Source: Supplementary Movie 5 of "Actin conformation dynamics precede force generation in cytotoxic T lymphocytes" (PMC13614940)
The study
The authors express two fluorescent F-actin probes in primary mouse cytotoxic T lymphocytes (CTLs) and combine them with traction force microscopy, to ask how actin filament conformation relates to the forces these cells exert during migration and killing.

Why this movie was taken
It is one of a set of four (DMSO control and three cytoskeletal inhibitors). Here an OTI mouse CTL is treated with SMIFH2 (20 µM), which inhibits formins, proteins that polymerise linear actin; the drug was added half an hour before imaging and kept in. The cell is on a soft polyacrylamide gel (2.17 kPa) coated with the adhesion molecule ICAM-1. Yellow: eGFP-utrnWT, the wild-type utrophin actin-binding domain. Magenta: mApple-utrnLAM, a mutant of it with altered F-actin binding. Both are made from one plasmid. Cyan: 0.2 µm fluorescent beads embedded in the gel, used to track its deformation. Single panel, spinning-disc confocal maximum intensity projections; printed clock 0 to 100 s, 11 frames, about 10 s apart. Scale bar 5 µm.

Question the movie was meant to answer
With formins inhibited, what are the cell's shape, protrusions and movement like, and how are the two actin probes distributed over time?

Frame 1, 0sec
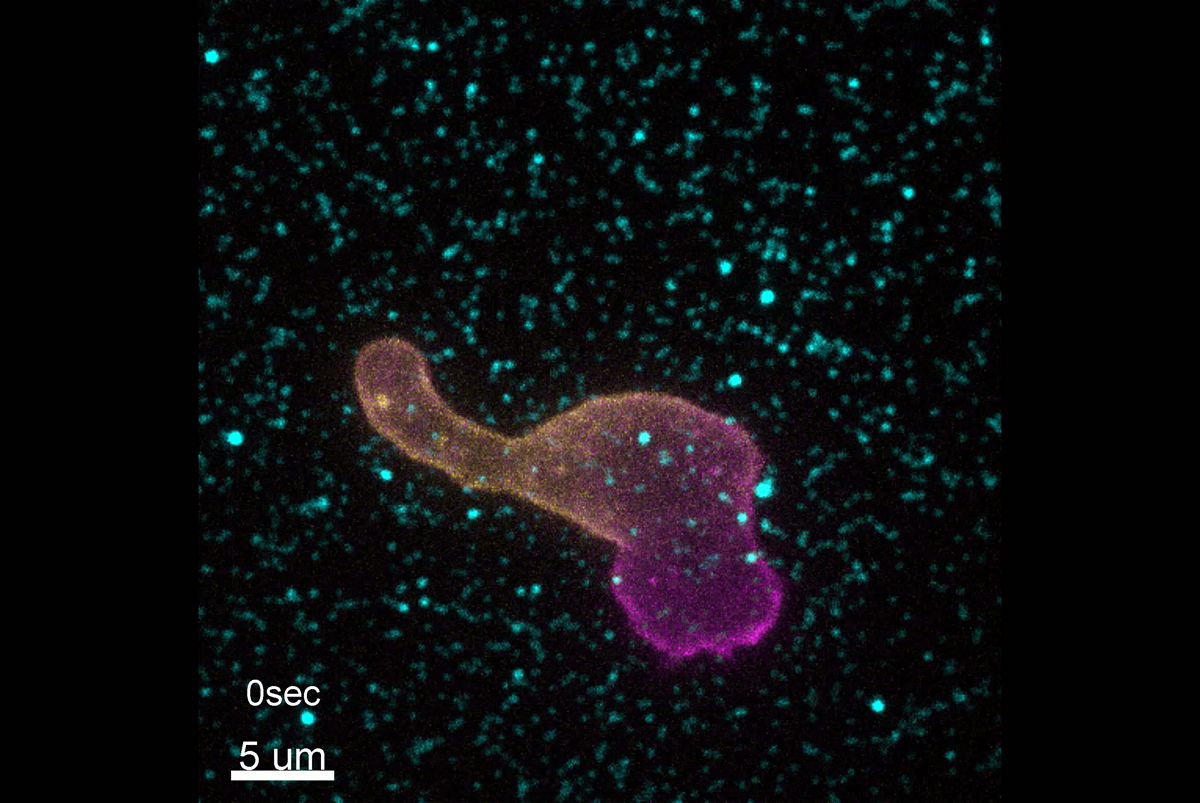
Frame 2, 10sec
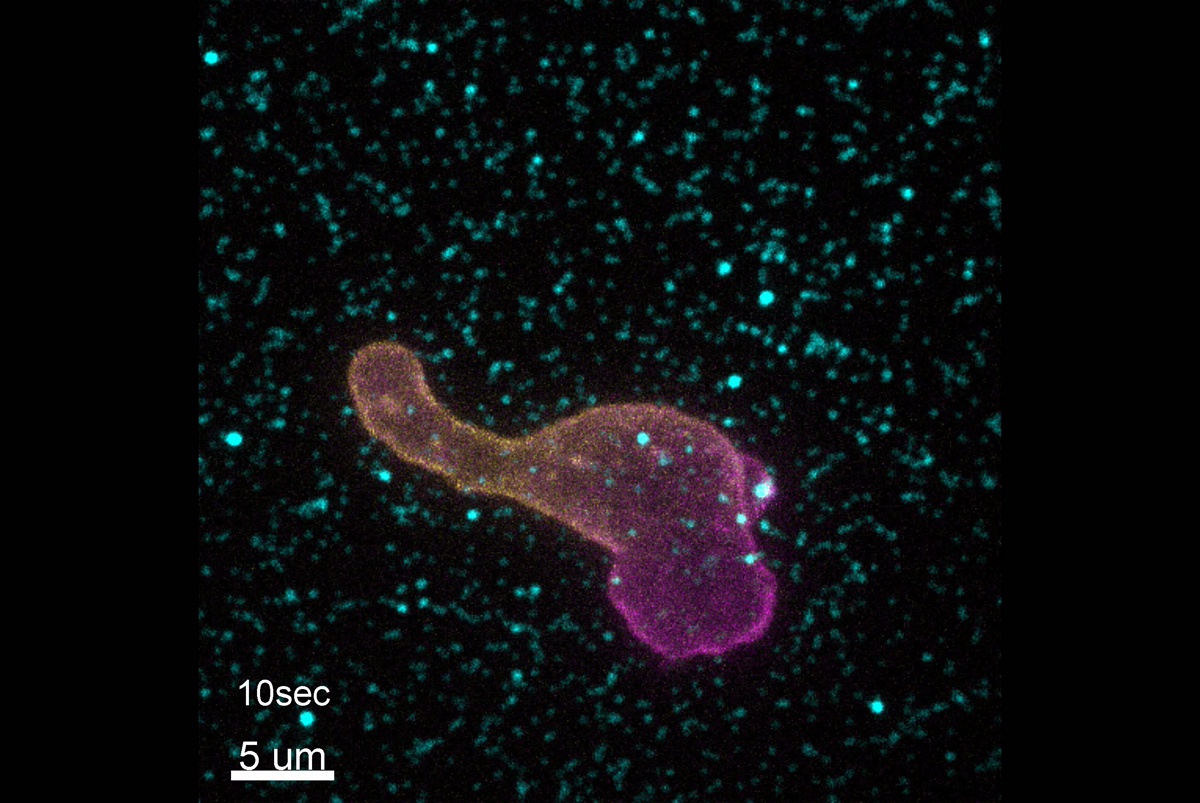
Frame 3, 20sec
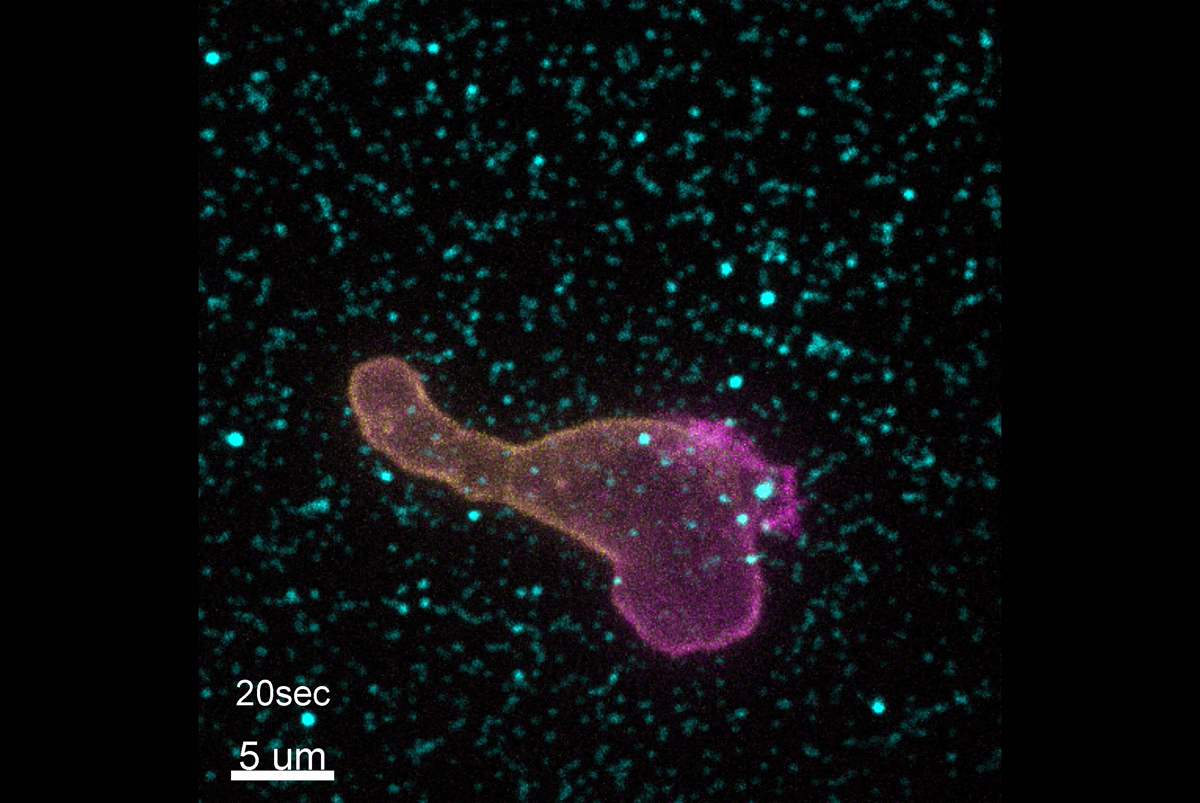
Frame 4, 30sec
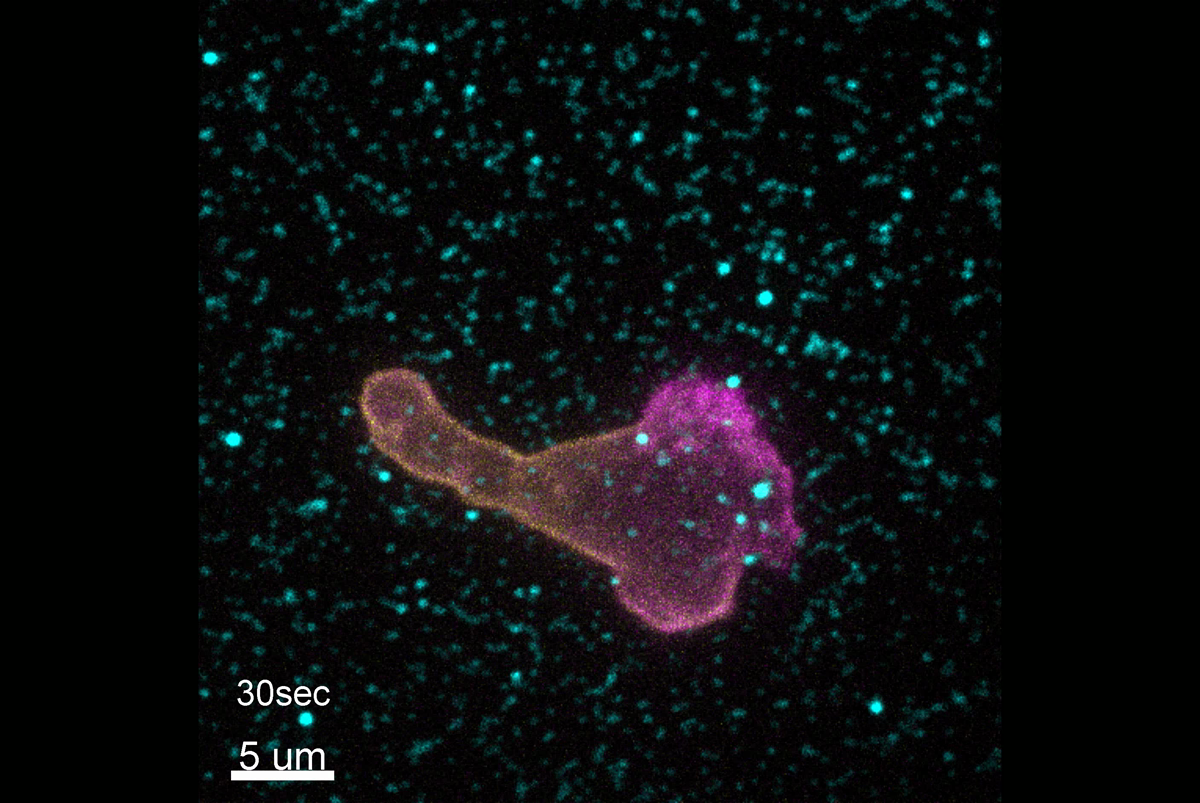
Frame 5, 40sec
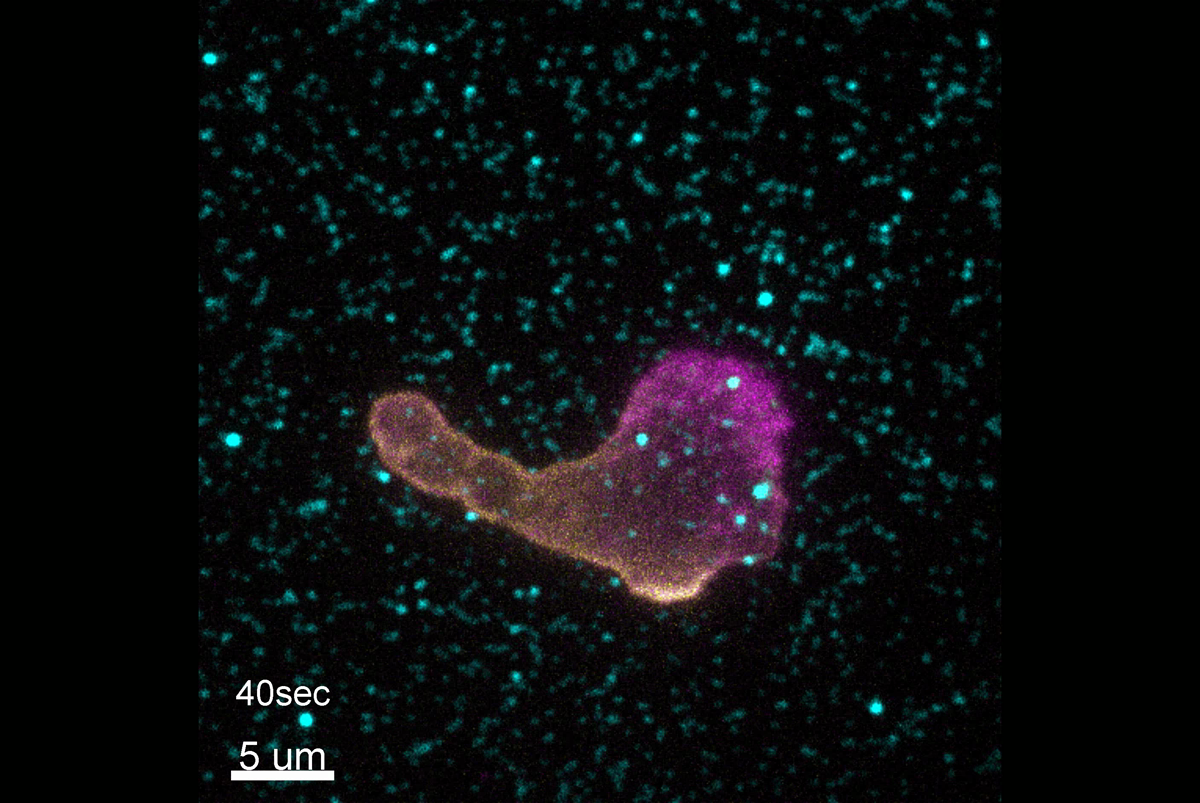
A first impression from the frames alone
A leading edge changes from utrnLAM-rich to utrnWT-rich actin in about a minute, and the change starts before the lobe retracts. Seen: the lobe starts strongly utrnLAM-dominated. By 10 s utrnLAM at its rim has fallen about a sixth and utrnWT has risen about 40%, with almost no change in lobe area. It becomes mixed by 30-40 s, a bright utrnWT-dominated cap at 50-60 s, and loses its utrnWT excess once absorbed at about 70 s. Across one step utrnWT nearly doubles while utrnLAM falls. Known: crowding of a shrinking cortex should brighten both probes, and the utrophin variants respond differently to F-actin state. Inference: filaments in this patch are remodelled in place (strain, myosin or cofilin binding, loss of branched actin), and the probe ratio may predict front failure seconds ahead. That lead rests on one interval in one cell.

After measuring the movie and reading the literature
Abandoned cell fronts change actin label while retracting
In four of four retracting lobes, in three killer T cells, the balance of two actin markers shifted from front-type towards rear-type, often starting while the lobe was still near full size, but a fifth lobe made the same shift and then grew, so the shift does not foretell retraction.

A migrating cytotoxic T cell often puts out a lobe, abandons it and starts another. What cannot be tested here comes first: there is no fluorophore swap, no total-actin, membrane, myosin or cofilin channel, and frames are 10 s apart. And one test failed: the marker ratio does not generally forecast retraction.

The observed switch is real. In the formin-inhibited cell the old lower lobe begins rich in utrnLAM. As a new front forms opposite, its rim utrnWT:LAM climbs 0.15, 0.25, 0.40, 0.61, 1.04, 1.54, 1.94 at 10 s steps while area falls from 36 to 2 um2. The first rise, about 40% under a cautious black-level offset, comes with 2% area loss. Whole-cell signal is stable and saturation negligible.

Several details change. The conversion is lobe-wide, not a rim patch. The lobe was already stalled and one flank receding at 0-10 s. The WT-rich ratio outlasts the bright cap. In this lobe total WT rises 81% by 30 s while LAM mostly leaves with the area, so crowding alone fails.

How general is it? The ratio rises in 4 of 4 retracting lobes, in three cells, including an untreated one; two of the four reach a ratio near or above 1. Net WT gain during area loss holds in only 2 of 4: in the second Movie 5 lobe the early rise is falling LAM density, and in the myosin-inhibited cell WT total is flat. A fifth lobe, in untreated Movie 1, rises from 0.41 to 0.90 and then grows to 92 um2. The ratio follows recent edge speed in four of five movies, not in Movie 4; ratio change adds forecasting power in Movie 5 only (-0.68, against 0.05, 0.11, -0.04 and 0.15).

The best reading, inferred, is loss of front identity: rear-type actin takes over a lobe whose front assembly has stopped, sometimes reversibly. Whether existing filaments change in place or new cortex replaces them is untested.

The paper reports static bias in migrating cells and a LAM-to-WT switch at the synapse, but I found no account of retracting lobes; its main figures could not be opened. The probes' front-rear preference was known, and a RhoA activator is reported to redistribute before dendritic-cell protrusions retract. What is left as new is a small time course in four lobes.

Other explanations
1) In-place change of existing filaments by strain, myosin or cofilin (first reader), about 15%. For: utrnWT/LAM dwell times respond to such partners in vitro (PMC7688639); rise at a near-stationary edge. Against: WT rises while LAM density barely falls, which fits added actin equally; ratio still rises under the myosin inhibitor (rim 0.12 to 0.67), so full myosin motor activity is not evidently needed (one cell).
2) Crowding of retained WT while LAM leaves with lost area, about 10% as sole cause in Movie 5 lower lobe. Against there: WT total nearly doubles. For: this suffices for Movie 3 (237 to 219 as area falls 20.5 to 8 um2) and for the retraction phase of Movie 5 right.
3) Body cortex or cytoplasm entering the lobe, or the lobe thickening or lifting (maximum projections of 0.8-1 um slices), about 7%. For: WT gradient flattens at 0-20 s; WT gain is lobe-wide. Against: WT peaks at the tip at 30-50 s, and LAM does not rise with it.
4) Fluorophore property (GFP/mApple never swapped), about 4%: not excluded.
5) Imaging artefact, about 2%: stable sums, low saturation, offset-robust. Display black level inflates early folds; channel alignment at 0-10 s could not be measured.
6) SMIFH2 effect, about 2%: same course in untreated Movie 1.

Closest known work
Nearest: PMC13614940 (source, opened). Same: probes, cells, and a LAM-to-WT switch in time. Differs: switch is at the immune synapse over hundreds of seconds; migration is treated as static bias.
PMC7688639 (Harris 2020, opened by keyword): made the probes; utrnLAM front, utrnWT relatively rear in neutrophil-like cells; cofilin and myosin alter dwell times. Passages read do not follow a retracting front.
PMC7265309 (opened by keyword): in dendritic cells the RhoA activator Lfc redistributes before exploratory protrusions retract (Video 7 title). Same: a rear-type change precedes retraction. Differs: signalling protein, 2 s sampling, no F-actin conformation probe.
PMC7246755 (review, opened by keyword): cites Shibata 2016, filamin actin-binding domain selecting posterior actin in Dictyostelium.
PMC7725310 (opened by keyword): pseudopod stop kinetics, branched front versus actin/myosin cortex.
PMC5730206 (abstract only): IQGAP1 at retracting edges.
Left as new: the time course of this probe pair in four retracting lobes of three T cells.

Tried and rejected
First rim masks reached into halo and gave falsely low rim values; first all-movie masks were too loose. All repeated with tight masks and an offset-robust ratio; the conclusions held. Predictive lead tested in five movies: only Movie 5 positive. Net WT gain as a general rule: rejected (2 of 4). Pure crowding: rejected for Movie 5 lower, not for Movie 3. Bleaching, saturation, black-level offset and drug specificity tested. Channel-edge offset failed at 0-10 s because utrnWT has no rim peak there. Movie 4 masks merged with a neighbouring cell in a check at some frames (cell area 219-227 um2); only the tail values, which are unaffected, are used. Bead displacement was not analysed.

